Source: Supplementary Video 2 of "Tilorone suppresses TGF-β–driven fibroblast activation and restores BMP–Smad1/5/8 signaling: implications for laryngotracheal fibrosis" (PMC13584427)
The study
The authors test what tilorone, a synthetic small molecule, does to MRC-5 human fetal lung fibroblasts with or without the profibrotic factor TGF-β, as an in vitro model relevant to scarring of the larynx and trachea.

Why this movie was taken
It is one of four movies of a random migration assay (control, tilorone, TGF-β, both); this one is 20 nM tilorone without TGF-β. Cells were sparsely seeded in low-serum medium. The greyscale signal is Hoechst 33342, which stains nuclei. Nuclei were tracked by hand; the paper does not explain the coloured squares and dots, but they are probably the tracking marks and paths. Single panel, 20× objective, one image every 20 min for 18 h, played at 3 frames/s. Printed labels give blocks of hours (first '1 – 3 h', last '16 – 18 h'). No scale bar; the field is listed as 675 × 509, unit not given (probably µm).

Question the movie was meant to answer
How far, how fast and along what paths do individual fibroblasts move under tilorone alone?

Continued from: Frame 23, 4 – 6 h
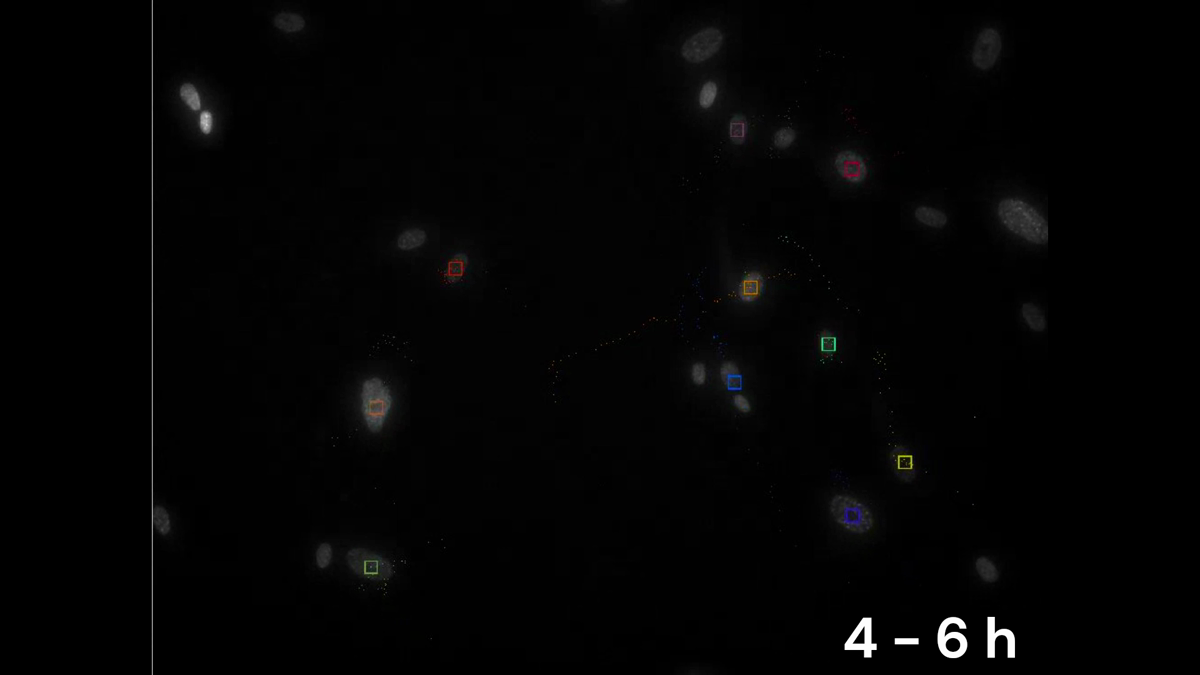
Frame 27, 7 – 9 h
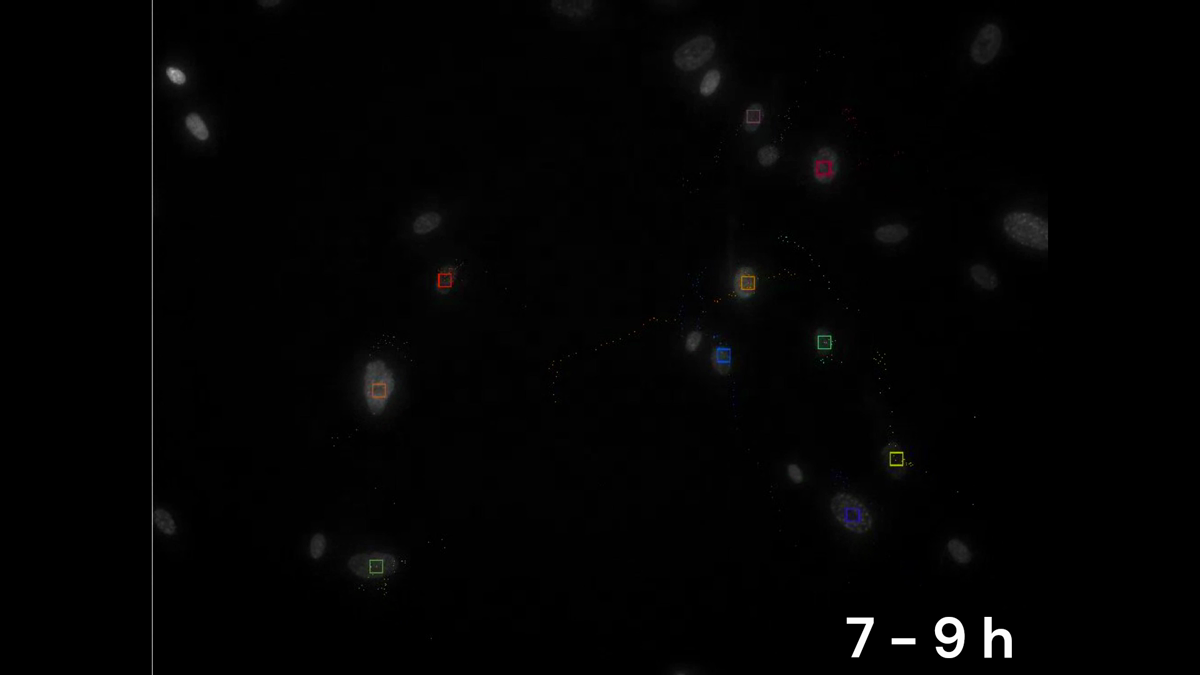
The small fibroblast that crossed beneath or over the tracked cell now breaks away completely. It covers about four of its nuclear lengths at a nearly even pace, while the tracked cell and the other small cell move slowly the opposite way. Such steady travel suggests a stable front renewed continuously rather than in bursts; it may be following matrix or a trail left by the group, which is unseen here.

The bright upper-left nuclei, after briefly lying side by side, separate abruptly late in the interval by more than a nuclear length. This makes the single binucleate cell I kept open unlikely: they are probably two cells whose contact has released.

At the right, two untracked cells and the upper tracked one crawl inward while the large edge nucleus hardly follows, so this is not drift. Their partly shared heading could be chance. Elsewhere large nuclei stay nearly fixed, and no mitosis is visible.

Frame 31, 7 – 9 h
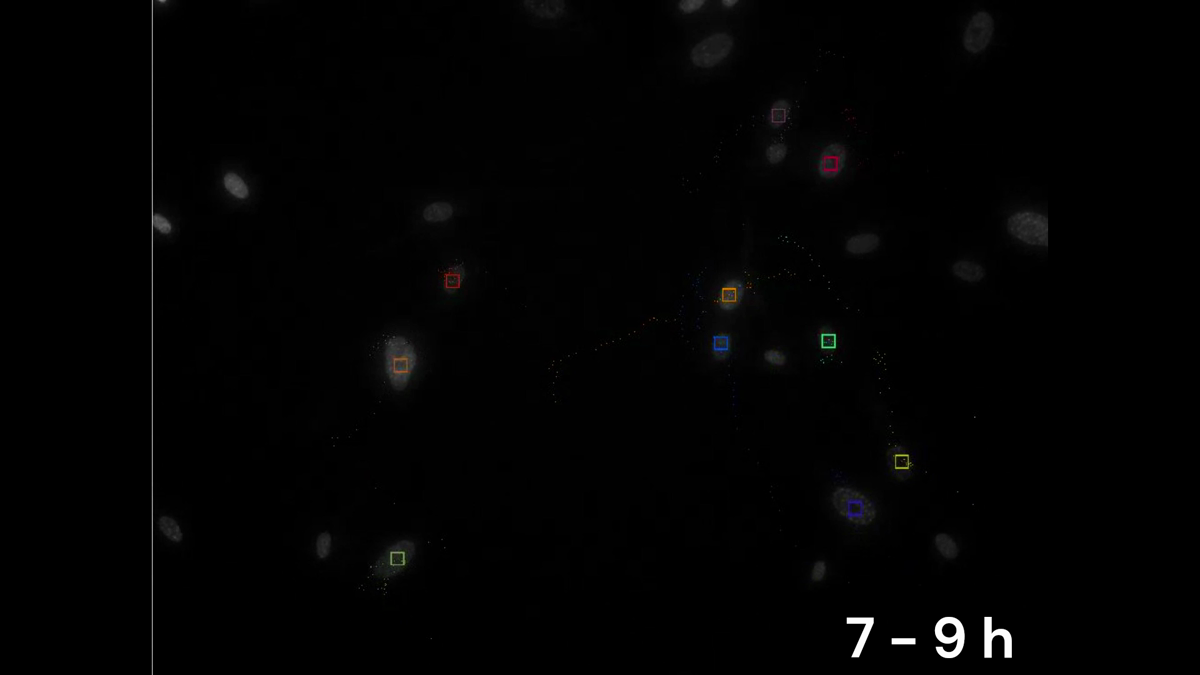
The small fibroblasts are now the fast explorers, slipping past larger neighbours without being captured. The one that broke away from the tracked cell keeps its course for another five or so of its nuclear lengths, about 1.2 µm/min if the field is 675 µm wide. It slows slightly while skirting the large speckled nucleus, then speeds up beyond it. That neighbour barely moves, so any contact neither stopped the runner nor dragged the large cell.

The other small cell, until now slow beside its tracked companion, accelerates. It swings to nearly horizontal, threads between two tracked nuclei and turns downward beyond them, probably after building a new front. The original trio has fully dispersed, so its shared heading was temporary.

The bright upper-left pair separates in opposite directions, confirming two cells rather than one binucleate cell; another nucleus enters from the left edge. At the top, a small nucleus crosses a large one and reaches the border.

Two large left-hand nuclei advance modestly beyond slight drift, so large cells are slower, not immobile. No mitosis is visible.

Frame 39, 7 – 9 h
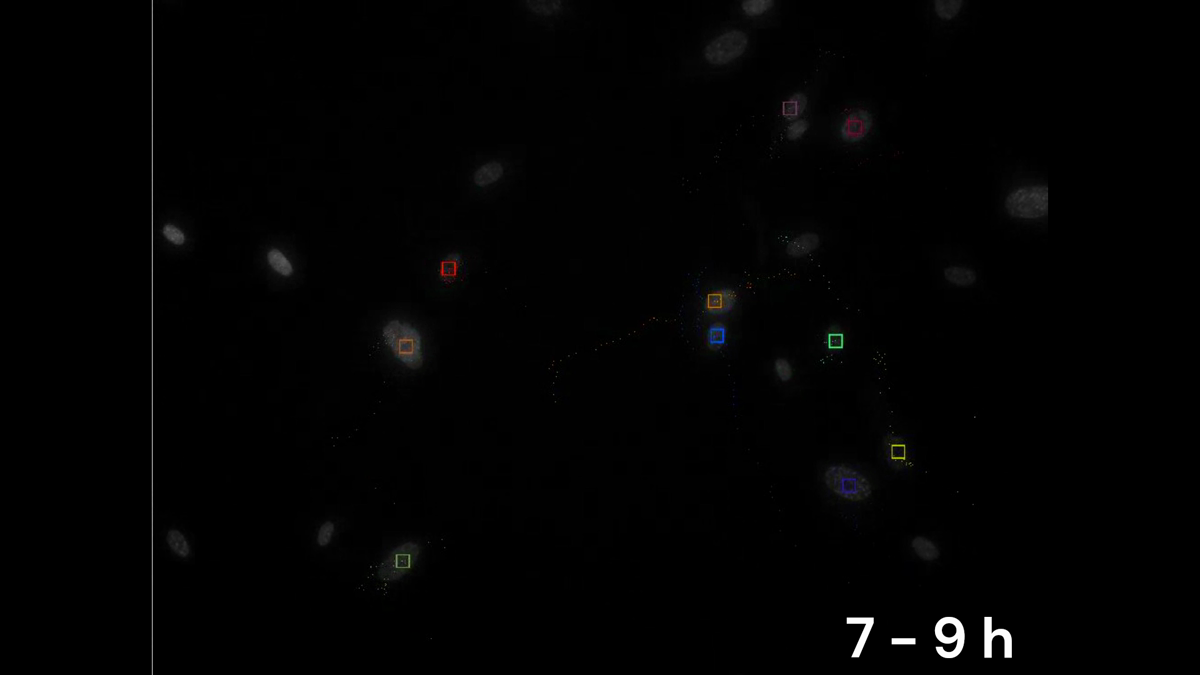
The fibroblasts now alternate between running and searching, and one shows a true reversal. The small untracked cell beside the central tracked pair first runs downward by about two nuclear lengths, then pauses and comes more than halfway back, beyond the slight common shift, its nucleus turning upright. Its front probably collapsed and a new one formed behind it; no nucleus stands in its way, though unseen protrusions could have met. Its former companion keeps going and leaves the field at the bottom, so its recorded path ends there.

Bursts appear elsewhere too. The leading bright upper-left cell advances about three nuclear lengths, mostly early, then slows, while the one behind stalls. At the right, the dim untracked cell continues inward for about two lengths.

The large, bright tracked nucleus at left tilts from upright to oblique while its position hardly changes, probably because its cell is reorienting. Its notched, lobed outline was already present hours earlier and nothing slides out of it, so it is best read as one lobed nucleus or two tightly stacked ones. Its speckled interphase chromatin argues against mitosis, and I see none elsewhere.

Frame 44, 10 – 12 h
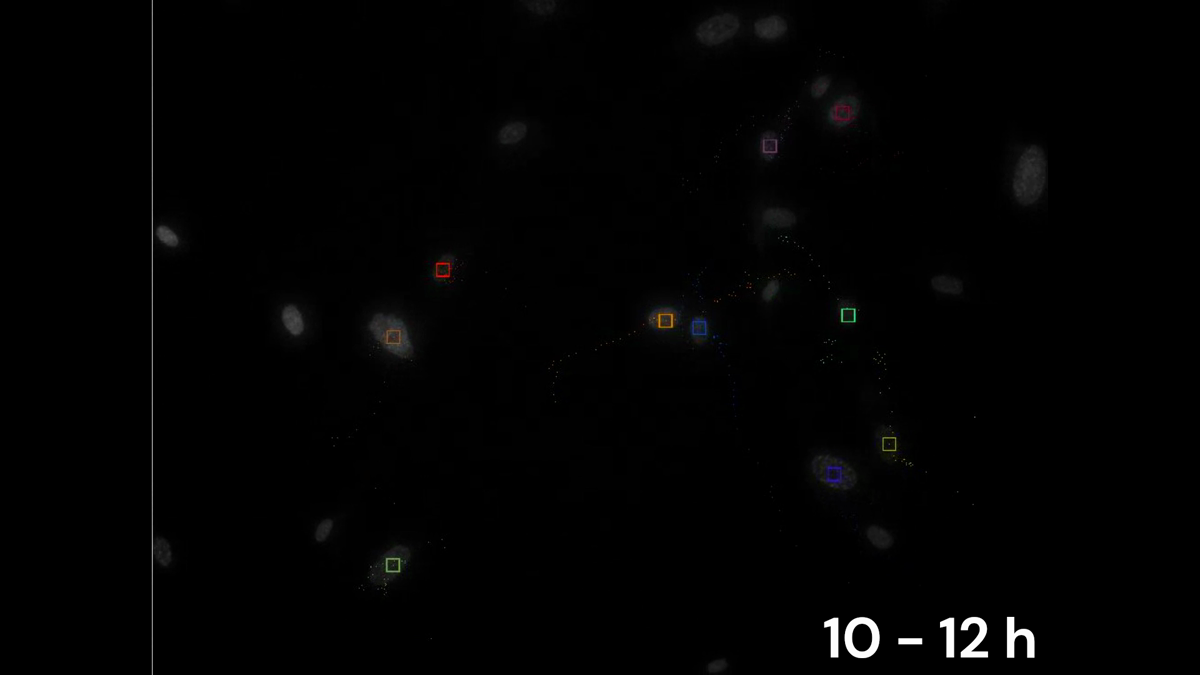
The fibroblasts keep remaking their fronts at different moments, so runs, turns and pauses coexist. The small cell that reversed was not just retracing its steps: it covers about three more nuclear lengths, speeding up over the first hour to just over 1 µm/min, and then almost stops. Its new front was evidently stable for about an hour and then weakened, with no nucleus in its path.

In the upper right, the tracked cell and its untracked neighbour overlap, pass and move apart in opposite directions, another encounter without capture, though overlap leaves their identities slightly uncertain. The upper cell of the central tracked pair crawls steadily sideways while the lower one hardly follows until late, so their nearness does not mean they share a front.

The leading bright cell at left, after slowing, turns downward and speeds up late as its nucleus swings nearly upright, probably reflecting repolarisation. Even the large right-edge nucleus rotates upright, so its cell is remodelling rather than inert. A nucleus enters at the bottom edge; it could be the cell that left there, but that gap cannot be bridged. No mitosis is visible.

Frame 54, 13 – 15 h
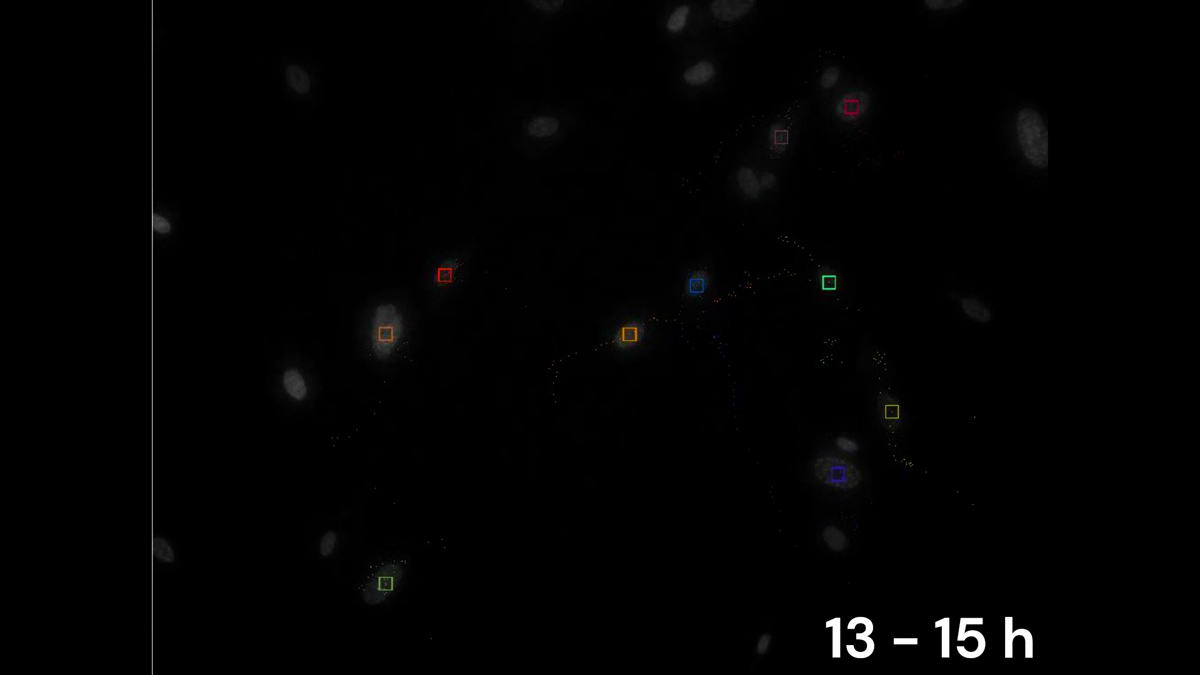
The fibroblasts keep running in bursts and reversing, with almost no common shift. The small untracked cell beside the central tracked pair, apparently the one that reversed before, has turned again: it covers about eight of its nuclear lengths downward, slowing midway and then sprinting some 40 µm in a single 20 min step, about 2 µm/min if the field is 675 µm wide, before it reaches the large speckled nucleus, which stays put. It has probably built another front, without visible obstruction.

The central tracked pair separates, one cell crawling up and the other sideways, confirming that they had independent fronts. The dim cell at the right, earlier moving inward, now heads steadily outward. At the top, nuclei enter along the edge and one cell crawls past a large neighbour.

Below the upper tracked cells, a faint, thin strand lies against a nucleus, then vanishes as a small, dim, rounded body appears there. A similar faint band lay in this region for hours before that nucleus arrived, so it was probably not drawn out of it. More likely a separate spindle-shaped cell, seen by its weakly stained nucleus or cytoplasm, let go of its tail and rounded up; a bud of recoiled chromatin is less likely. The unequal sizes and lack of condensed chromosomes argue against division.

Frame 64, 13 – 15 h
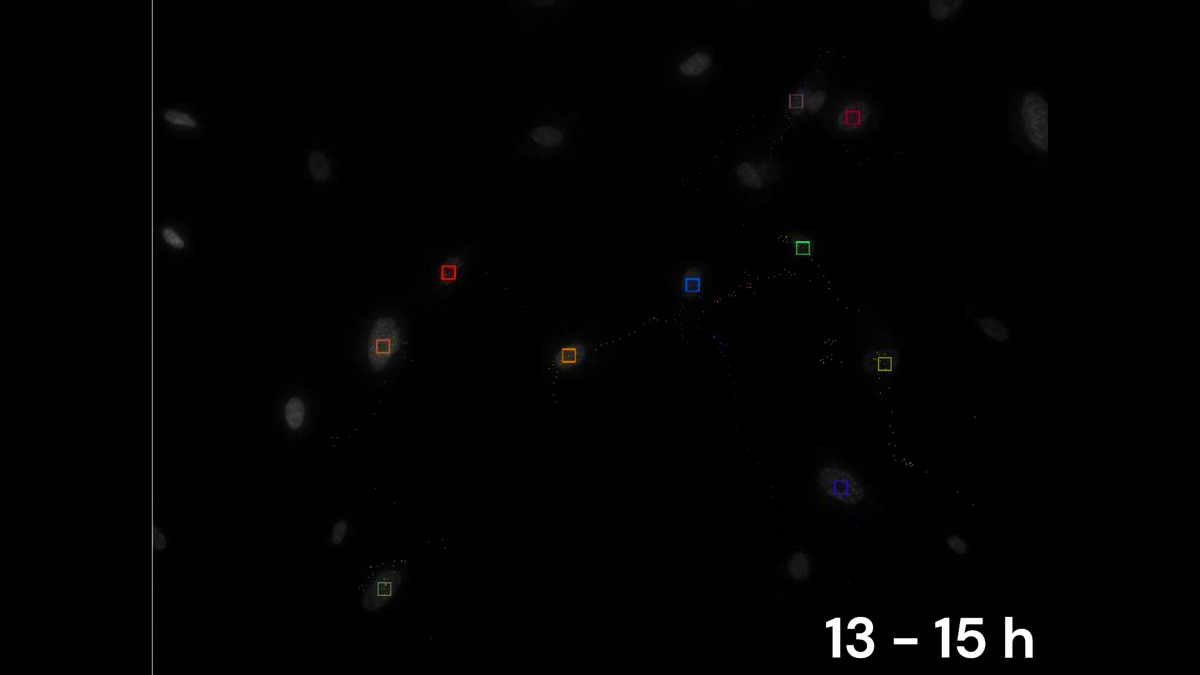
The fibroblasts still choose their fronts independently, and contact still delays rather than captures them. The small runner that reached the large speckled nucleus lingers beside it. It then skirts past and runs obliquely away for about seven of its own nuclear lengths in all, mostly late, while the large cell barely moves. It probably stalled at the neighbour's edge until a protrusion found free substrate, though membranes are unseen.

Two mid-field tracked cells crawl steadily, one sideways and one diagonally upward; a third, farther right, climbs early and then slows. In the upper right, a tracked cell and a small untracked one converge late until their nuclei almost touch. The dim upper-left cell slows early and then resumes at a fairly even pace, advancing between two and three nuclear lengths. The late sprint belongs to a bright cell that enters from the left edge and covers about one nuclear length in its last 20 min.

The small body beside the nucleus below the upper tracked cells grows broader and dimmer. This fits a second nucleus spreading flat as its cell flattens again, better than a bud of recoiled chromatin, though focus could contribute. No mitosis is visible.

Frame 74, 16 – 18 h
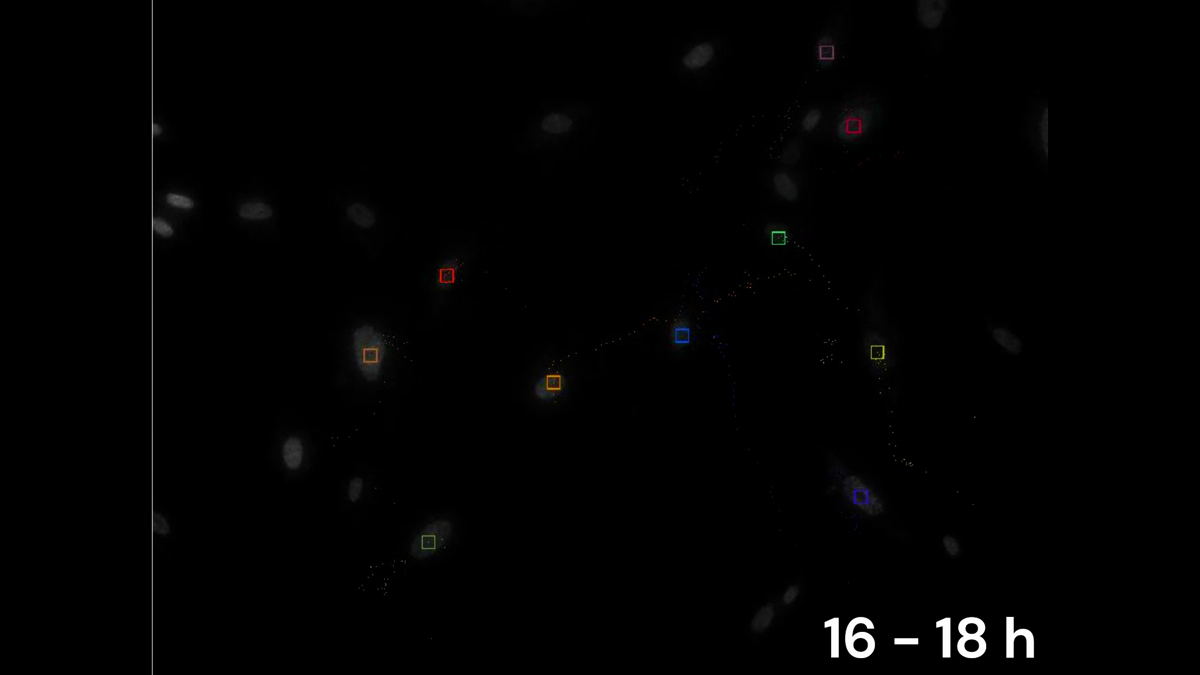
The fibroblasts are still motile at the end, with no common shift and no shared heading. The bright upper-left cell runs inward about three nuclear lengths, fastest midway, while others enter from that edge. The large tracked cell near the bottom left stays put, then crawls diagonally upward by over a nuclear length, probably once a new front gained traction. The central tracked cell moves steadily back downward, another reversal.

Contacts remain brief: the converging upper-right pair separates as the tracked cell continues upward. The dim body below them now sits clear of its neighbour, which favours a separate nucleus over a chromatin bud. At the bottom, a small nucleus enters and appears to slip past a larger one. Even the large speckled nucleus shifts and narrows, probably as its cell elongates.

No mitosis is visible, so movement dominates here. Sustained motility under tilorone is clear, but whether tilorone slows or speeds it requires drift-corrected tracks and the control.

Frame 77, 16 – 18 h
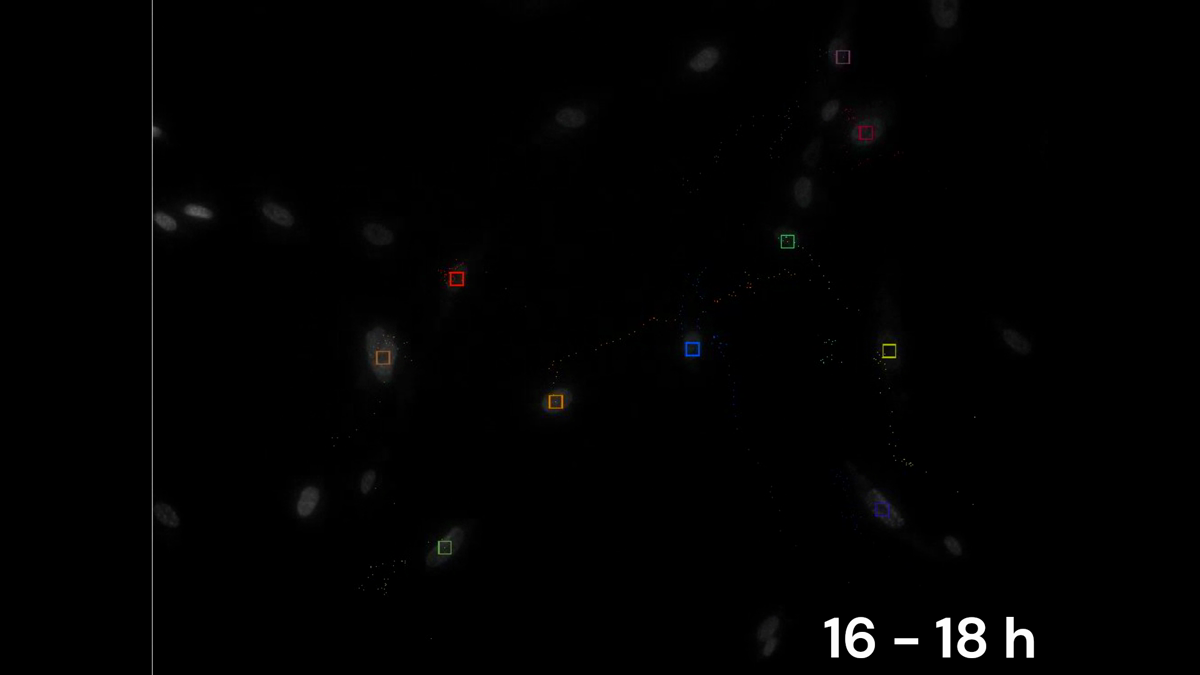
The fibroblasts are still polarising independently, and few of them are running. Many nuclei, large and small, share a sideways shift of about a third of a nuclear length, best read as returning field drift. This also helps carry the large right-edge nucleus out of view.

The clear runner is the bright untracked cell at lower left. It moves downward by about one and a half nuclear lengths across both steps, roughly 0.8 µm/min if the field is 675 µm wide, so its front is probably being renewed steadily. The two mid-field tracked cells crawl modestly downward relative to the drift.

At the bottom, the small nucleus approaches the larger one, then ends below it late, apparently slipping back. That suggests a reversal, though overlap could have swapped their identities. The large speckled nucleus lengthens within a faint spindle-shaped haze, possibly weak cytoplasmic signal, which supports the elongating cell body I proposed. No mitosis is visible.

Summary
MRC-5 fibroblasts migrate by repeatedly building a front, gripping the substrate and releasing the rear. Hoechst shows only the nucleus carried along, so actin, adhesions and membranes are inferred. During 1–3 h, field drift dominated, but cells already separated, turned and slid past one another. By 4–6 h drift was small and motility was plainly uneven: small nuclei near the bottom travelled together, then dispersed, while several large ones hardly moved. At 7–9 h one small cell ran steadily and another reversed. Runs, pauses and new reversals continued through 10–15 h, and contacts delayed cells without holding them. At 16–18 h cells still moved independently, although a slight drift returned. Chromatin stayed interphase-like. The system therefore behaved as independently repolarising cells without a shared cue. Single 20-minute steps often persisted into runs of an hour or more, then gave way to turning.

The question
Largely for this field; only provisionally for tilorone. All values assume a field 675 µm wide. After drift correction, nuclei moved on average about 5 µm per 20 min, or 0.26 µm/min, but very unevenly: runs lasting an hour reached 1.1–1.3 µm/min, and one small cell twice covered about 40 µm in 20 min (2 µm/min). Between the late 1–3 h frame and the end, one tracked mid-field cell moved roughly 200 µm net and its small companion about 120 µm, while the tracked left-centre cell ended almost where it began. The farthest traveller followed, a dim cell that starts at left, went about 240 µm and carries no mark. Paths mix straight runs, pauses and reversals. Two limits matter: early drift, about 45 µm in the first step and 60 µm in all, rivals real displacement, and some of the fastest cells are unmarked.

Measured the same way, the companion fields moved faster: about 0.35 µm/min in the control, 0.36 with TGF-β and 0.39 with both. This field is therefore the slowest, which would fit tilorone lowering motility. With one field per condition, different cell densities and imperfect linking of overlapping nuclei, it does not establish a drug effect.

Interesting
Small nuclei often belong to runners, and the large speckled nuclei to slow cells. Across cells followed for at least 5 h, mean speed falls with nuclear area (rank correlation about −0.4, 28 tracks). The trend is similar but weaker in the control field and near zero in both TGF-β fields. Large cells may be more spread and adhesive, polyploid or senescent. The trend is moderately sure here, but large cells sometimes crawl and the cause is a guess. Test: correlate speed with nuclear area and integrated DNA signal in replicate fields, then stain for senescence markers and adhesions.

Cells repeatedly cross or skirt neighbours without lasting attachment. This could mean weak contact inhibition of locomotion, or cells passing over one another. I am confident that nuclei cross, but unsure that membranes touch. Test: add a membrane label, image in 3D, and perturb N-cadherin, in both treated and control cells.

I saw no mitosis, while Hoechst signal faded and faint spindle-shaped haze appeared around some late nuclei. Nuclear signal also fell in the companion fields, control included, so fading is not peculiar to tilorone; bleaching or dye loss is likely, though display scaling is unknown. Low serum may hold cells in arrest; dye phototoxicity could contribute, and arrest is uncertain in so few cells. Test: use EdU or a cell-cycle reporter, vary serum and light dose, and include no-Hoechst and no-tilorone controls.

